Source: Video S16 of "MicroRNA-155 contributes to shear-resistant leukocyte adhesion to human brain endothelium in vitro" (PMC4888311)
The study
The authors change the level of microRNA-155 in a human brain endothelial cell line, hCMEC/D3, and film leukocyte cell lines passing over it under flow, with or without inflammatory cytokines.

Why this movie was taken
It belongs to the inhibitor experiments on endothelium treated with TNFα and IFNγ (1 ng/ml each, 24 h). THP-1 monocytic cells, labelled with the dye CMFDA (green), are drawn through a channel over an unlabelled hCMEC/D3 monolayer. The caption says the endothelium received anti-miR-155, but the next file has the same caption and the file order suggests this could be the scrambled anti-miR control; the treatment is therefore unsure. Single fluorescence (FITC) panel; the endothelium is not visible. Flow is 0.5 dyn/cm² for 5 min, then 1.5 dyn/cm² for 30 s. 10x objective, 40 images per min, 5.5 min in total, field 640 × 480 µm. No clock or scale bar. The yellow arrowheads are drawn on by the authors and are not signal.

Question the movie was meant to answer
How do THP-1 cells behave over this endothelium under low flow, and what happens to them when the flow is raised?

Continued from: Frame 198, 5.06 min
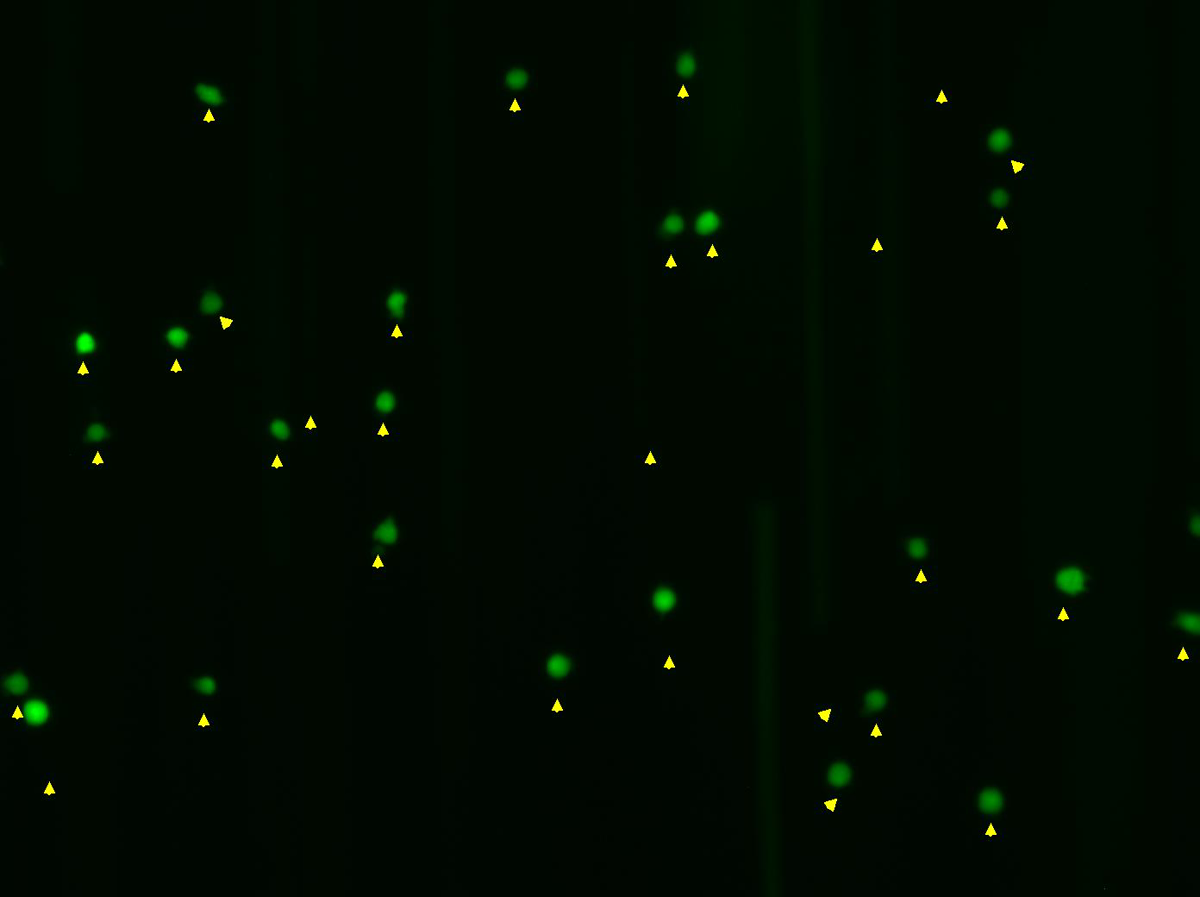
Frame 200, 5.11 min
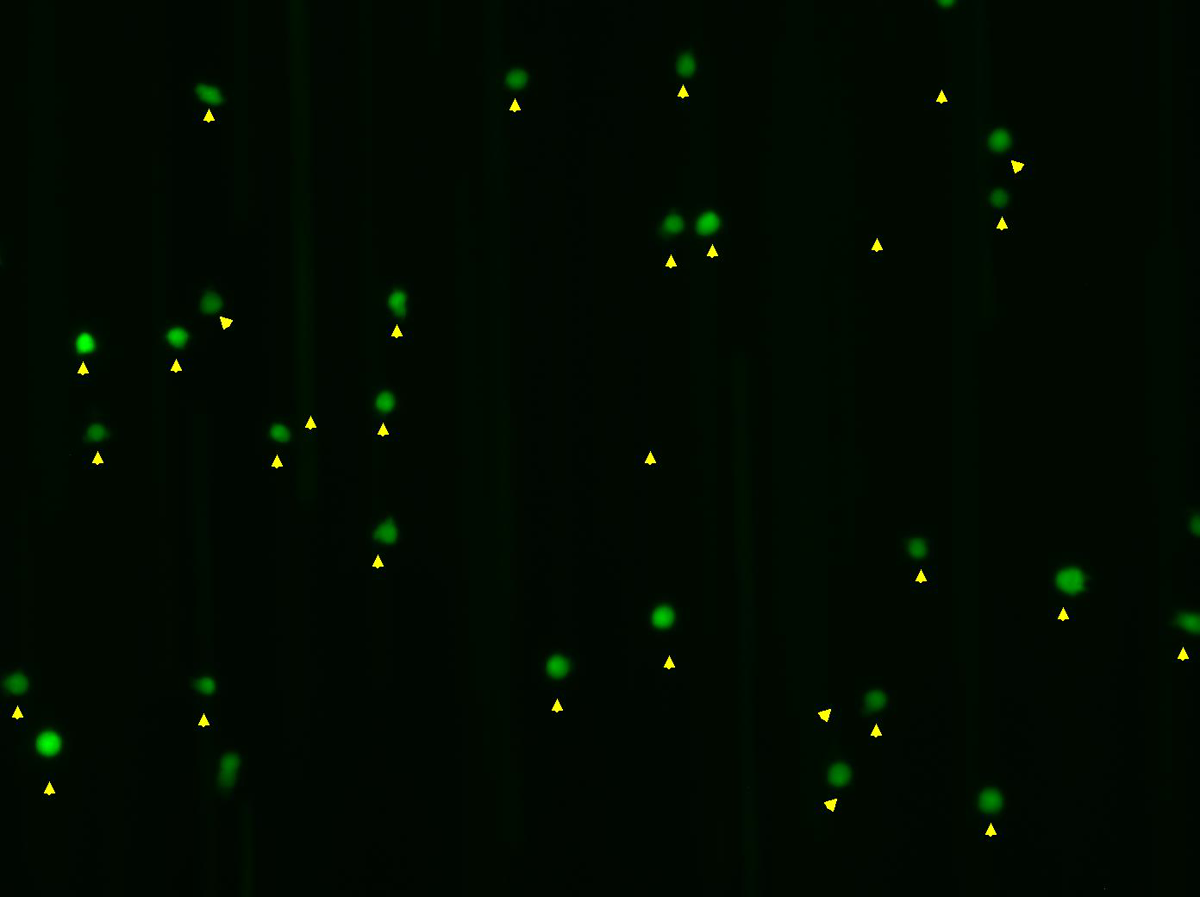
The inflamed endothelium holds all 27 THP-1 cells, but two of them slip before catching again. The bright newcomer, whose arrest was untested, moves about 17 µm downstream and slightly sideways between 5.06 and 5.09 min, roughly 11 µm/s, then only about 1 µm in the next 1.5 s. A mid-field cell slips about 8 µm over the same first interval, then also nearly stops. In both, bonds probably failed and new integrin contacts formed ahead within a second or so.

Their shared timing fits the onset of 1.5 dyn/cm², but 25 cells stay within about 2 µm, and free-cell trails, at about 225 to over 270 µm, are no longer than before. Either the rise has not fully arrived or most bonds already resist it.

Capture may continue: a cell edges into view at the upstream border, and near the downstream border another leaves an oblique smear of about 20 µm, strongly slowed. Neither arrest is tested.

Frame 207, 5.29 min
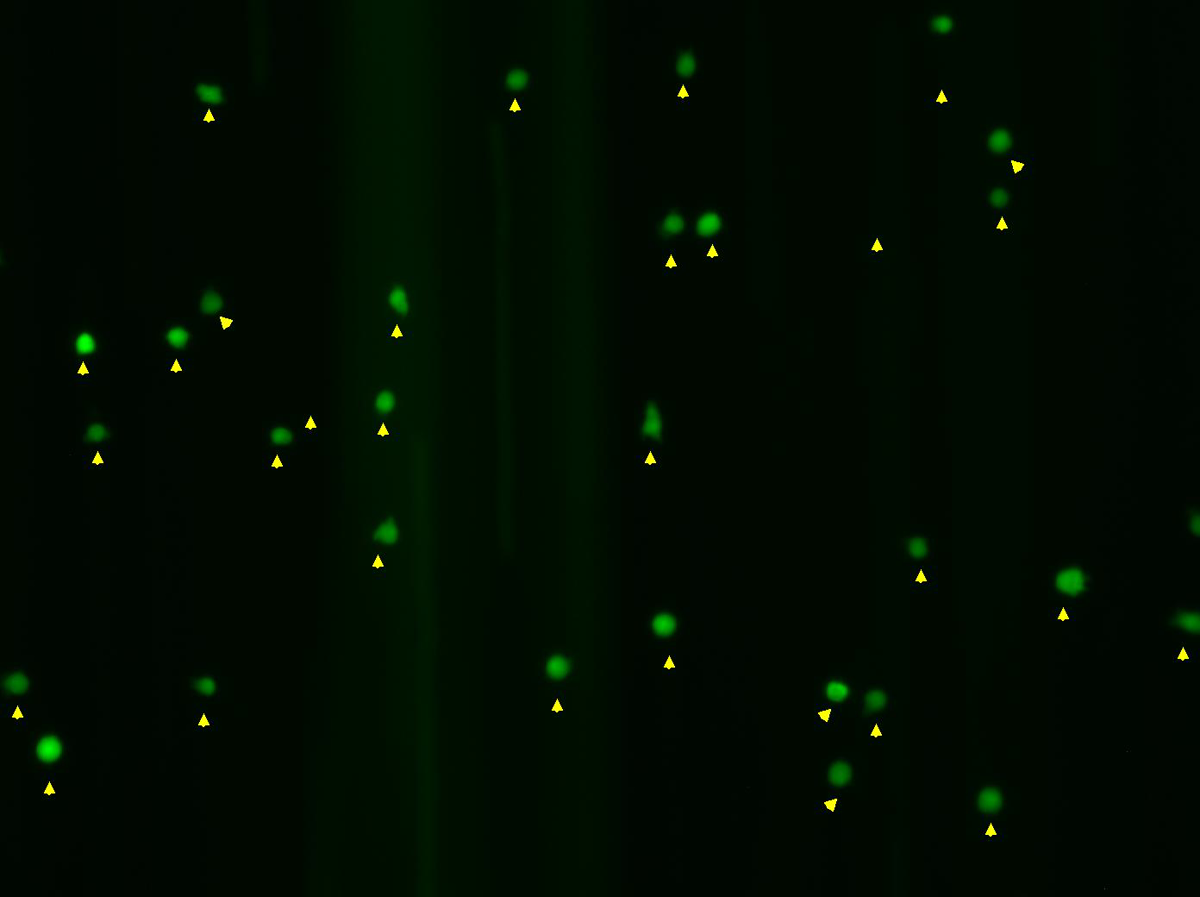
The inflamed endothelium now holds 30 THP-1 cells: all 27 remain and three more have joined, although the nominal switch to 1.5 dyn/cm² came about 17 s ago. One newcomer appears by 5.17 min and creeps about 5 µm in 7.5 s, so its bonds hold but still slip. The cell at the upstream border advances roughly 13 µm, mostly before 5.24 min, then stops; this looks like a slow roll ending in a young hold that has been tested for only a few seconds. The third, present by 5.24 min, stays still with a persistent upstream point, perhaps membrane pulled from a trailing anchor.

The smeared cell near the downstream border has gone by 5.14 min, so its slowing did not become arrest.

Among established cells, the two recent slippers creep only about 3 to 5 µm. Measurable free-cell trails remain about 210 to 245 µm, so a threefold rise is not evident. If it has arrived, adhesion resists it well; if not, the test is still pending. Broad bands probably come from defocused material above the wall.

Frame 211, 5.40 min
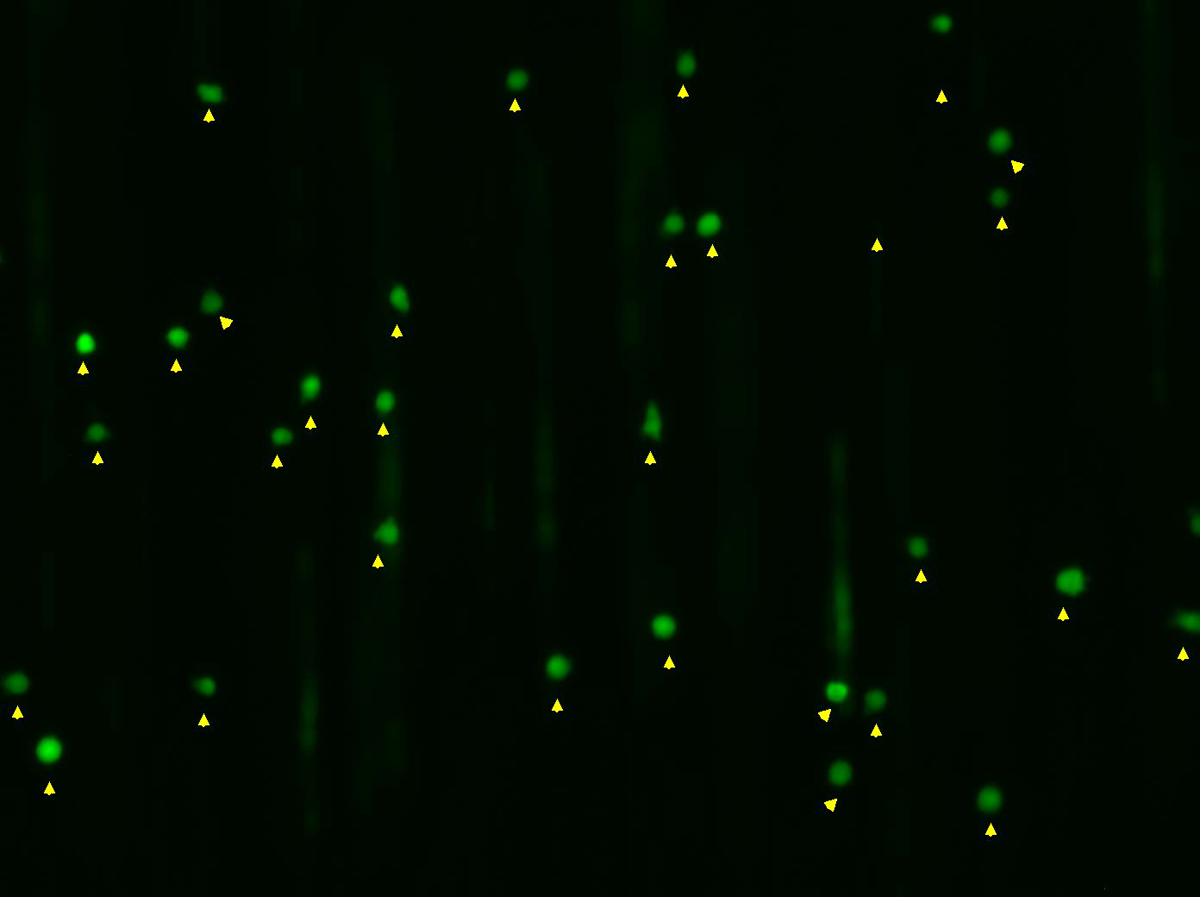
The inflamed endothelium still holds all 30 bound THP-1 cells, each staying within 1 to 2 µm, and catches a 31st. The newcomer, absent at 5.37 min, appears compact at 5.40 min close to two bound cells. A small downstream lobe may be a projection or motion during the exposure, and its arrest is untested.

The free monocytes also change. Their trails remain long and even through 5.37 min, one reaching about 310 µm. At 5.40 min several become brighter, beaded and shorter, about 80 to 160 µm, in widely separated places, as if the cells stopped and started within one exposure. Adhesion would slow cells individually, so a shared, jerky change in flow is more likely. Other recordings of this series show the same beaded trails at the same stage, which points to the pump, perhaps its change of rate taking effect, rather than to this endothelium.

If so, these cells are now meeting unsteady drag, and none has yet let go. One such trail ends about 15 µm upstream of a bound cell, which does not shift. Sustained 1.5 dyn/cm² is still not evident from the free cells.

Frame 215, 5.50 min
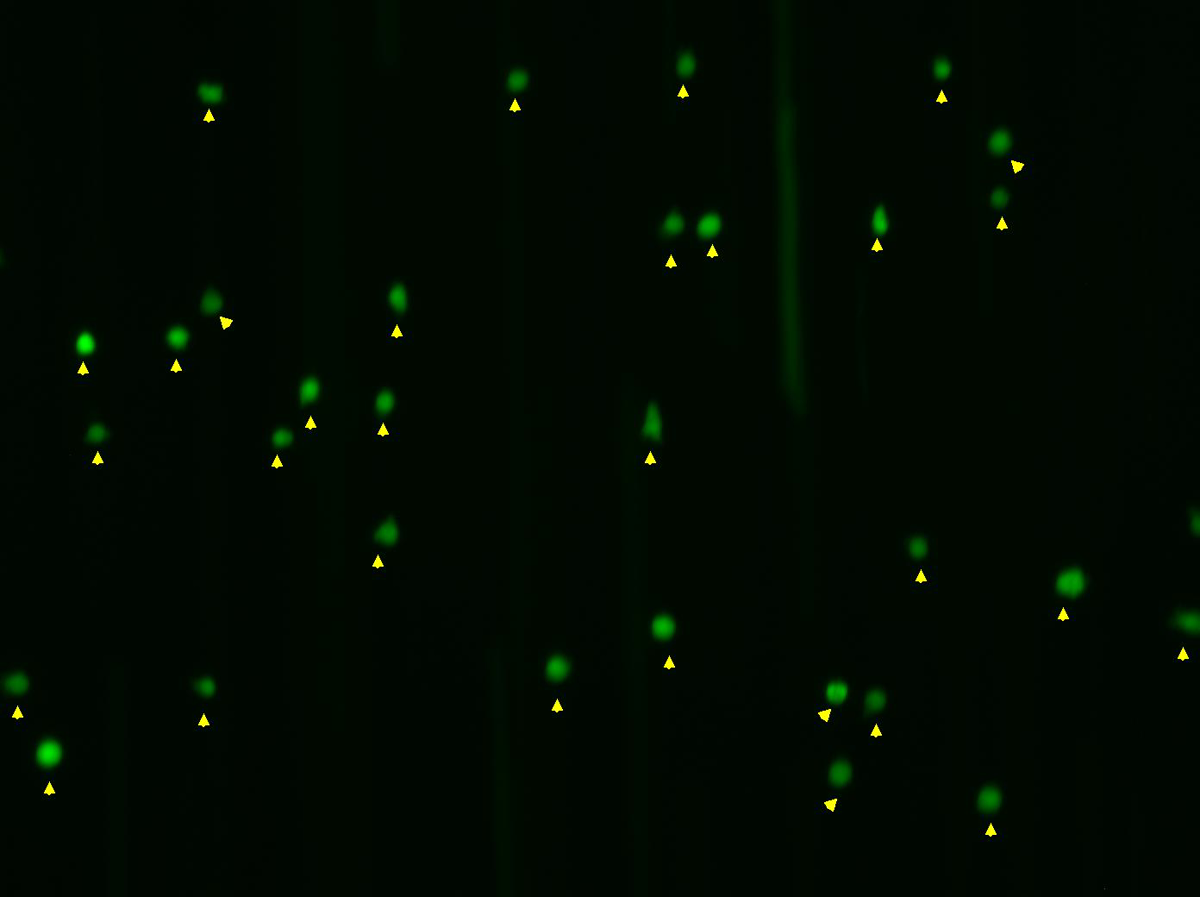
The inflamed endothelium ends the movie holding 32 THP-1 cells, none of them lost. The untested cell from 5.40 min creeps about 2 µm. Another appears by 5.42 min and creeps less than 2 µm in the remaining 4.5 s. It is tapered upstream, probably stretched by drag against trailing bonds.

The free-cell trails are still beaded at 5.42 min, so the flow is unsteady for a few seconds, and one held monocyte yields at just that time. The young cell near the upstream border slips about 23 µm between 5.40 and 5.45 min, near 8 µm/s, then holds: its bonds probably failed and re-formed farther on. The other held cells shift at most about 2 µm. In a companion recording the same disturbance moves six of about 14 held cells by roughly 10 to 55 µm at once, so it can test adhesion, and most cells here pass that test.

Afterwards the trails are long and even again, one about 290 µm at 5.47 min, but they still do not show a clear threefold rise. Retention through the nominal 1.5 dyn/cm² period suggests strong adhesion, without spreading or visible crossing. With the treatment unsure, this cannot reveal miR-155's effect.

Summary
Cytokine-treated brain endothelium can arrest passing monocytes: brief bonds slow a cell, then integrins probably bind VCAM-1 and ICAM-1 firmly enough to balance drag. Only the labelled THP-1 cells are visible here, so these molecules are inferred.

The single cell at 0.00 min was held for about 11 s, let go, and was almost certainly caught again about 50 µm downstream at 0.21 min; it then stayed held to the end, apart from a small slip near 1.3 min. No other cell was captured for more than two minutes. After three captures by 2.42 min, the count rose to seven at 2.85, fourteen at 3.52, 21 at 3.93 and 27 at 5.06 min. Increasing trails suggest that delivery drove much of this rise, since making new adhesion molecules takes hours. Many cells slipped or rolled micrometres to tens of micrometres before holding; others braked and left, including a pair lost between 4.29 and 4.32 min.

After the nominal flow rise at 5 min, no established cell was lost. At 5.50 min 32 remained, compact, without clear spreading, crawling or crossing. All faded slowly while held, probably from bleaching or dye loss.

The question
The movie answers this partly. At low flow, THP-1 cells pass freely, brake briefly and leave, or slip and then arrest; the frames from 2.85 to 5.06 min show durable accumulation.

Around and after the planned rise to 1.5 dyn/cm², all 27 cells present at 5.06 min remain at 5.50 min and more join. Three young cells slip roughly 8 to 24 µm and catch again, two together at 5.09 min and one at 5.40 to 5.45 min. The last coincides with beaded free-cell trails, a sign of jerky flow that recurs at the same stage in companion recordings and dislodges many cells in one of them. This suggests strong adhesion, but free-cell trails never clearly show a threefold speed increase, and the high-flow period is short. Resistance to the higher shear is therefore not proven. The companion movie with the same caption ends with only 12 held cells. If this one is really the control, that difference would fit less adhesion when miR-155 is blocked, but one movie each, with unsure labels and no measured delivery, cannot settle it.

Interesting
1. Cells slip and catch again. The fourteenth moved about 15 µm after 3.52 min, then held, and two newcomers near 4.95 min jumped over 25 µm before stopping. Failed bonds were probably replaced downstream. The movement is well supported; the mechanism is a guess. Faster imaging with VLA-4 or LFA-1 blockade, or an integrin-activation reporter, would test it.

2. Some bound cells have a lasting upstream point, clear in two tapered cells at 5.50 min. Membrane may be pulled from trailing anchors, spreading load over more bonds; THP-1 cells do form such tethers on VCAM-1 through VLA-4 (PMC3656870). The shape is clear, the tether interpretation moderately likely. Membrane dye at high magnification, with flow stopped and restarted, would show whether the points recoil and regrow.

3. Contact between monocytes may slow followers without securing them. Trails bent around bound cells, and the untested pair at 4.29 min vanished together. Confidence is low, because height above the wall is unknown. Tracking in depth at different cell densities, against randomised positions, would separate collision from chance; blocking PSGL-1 or L-selectin would test monocyte-to-monocyte adhesion.

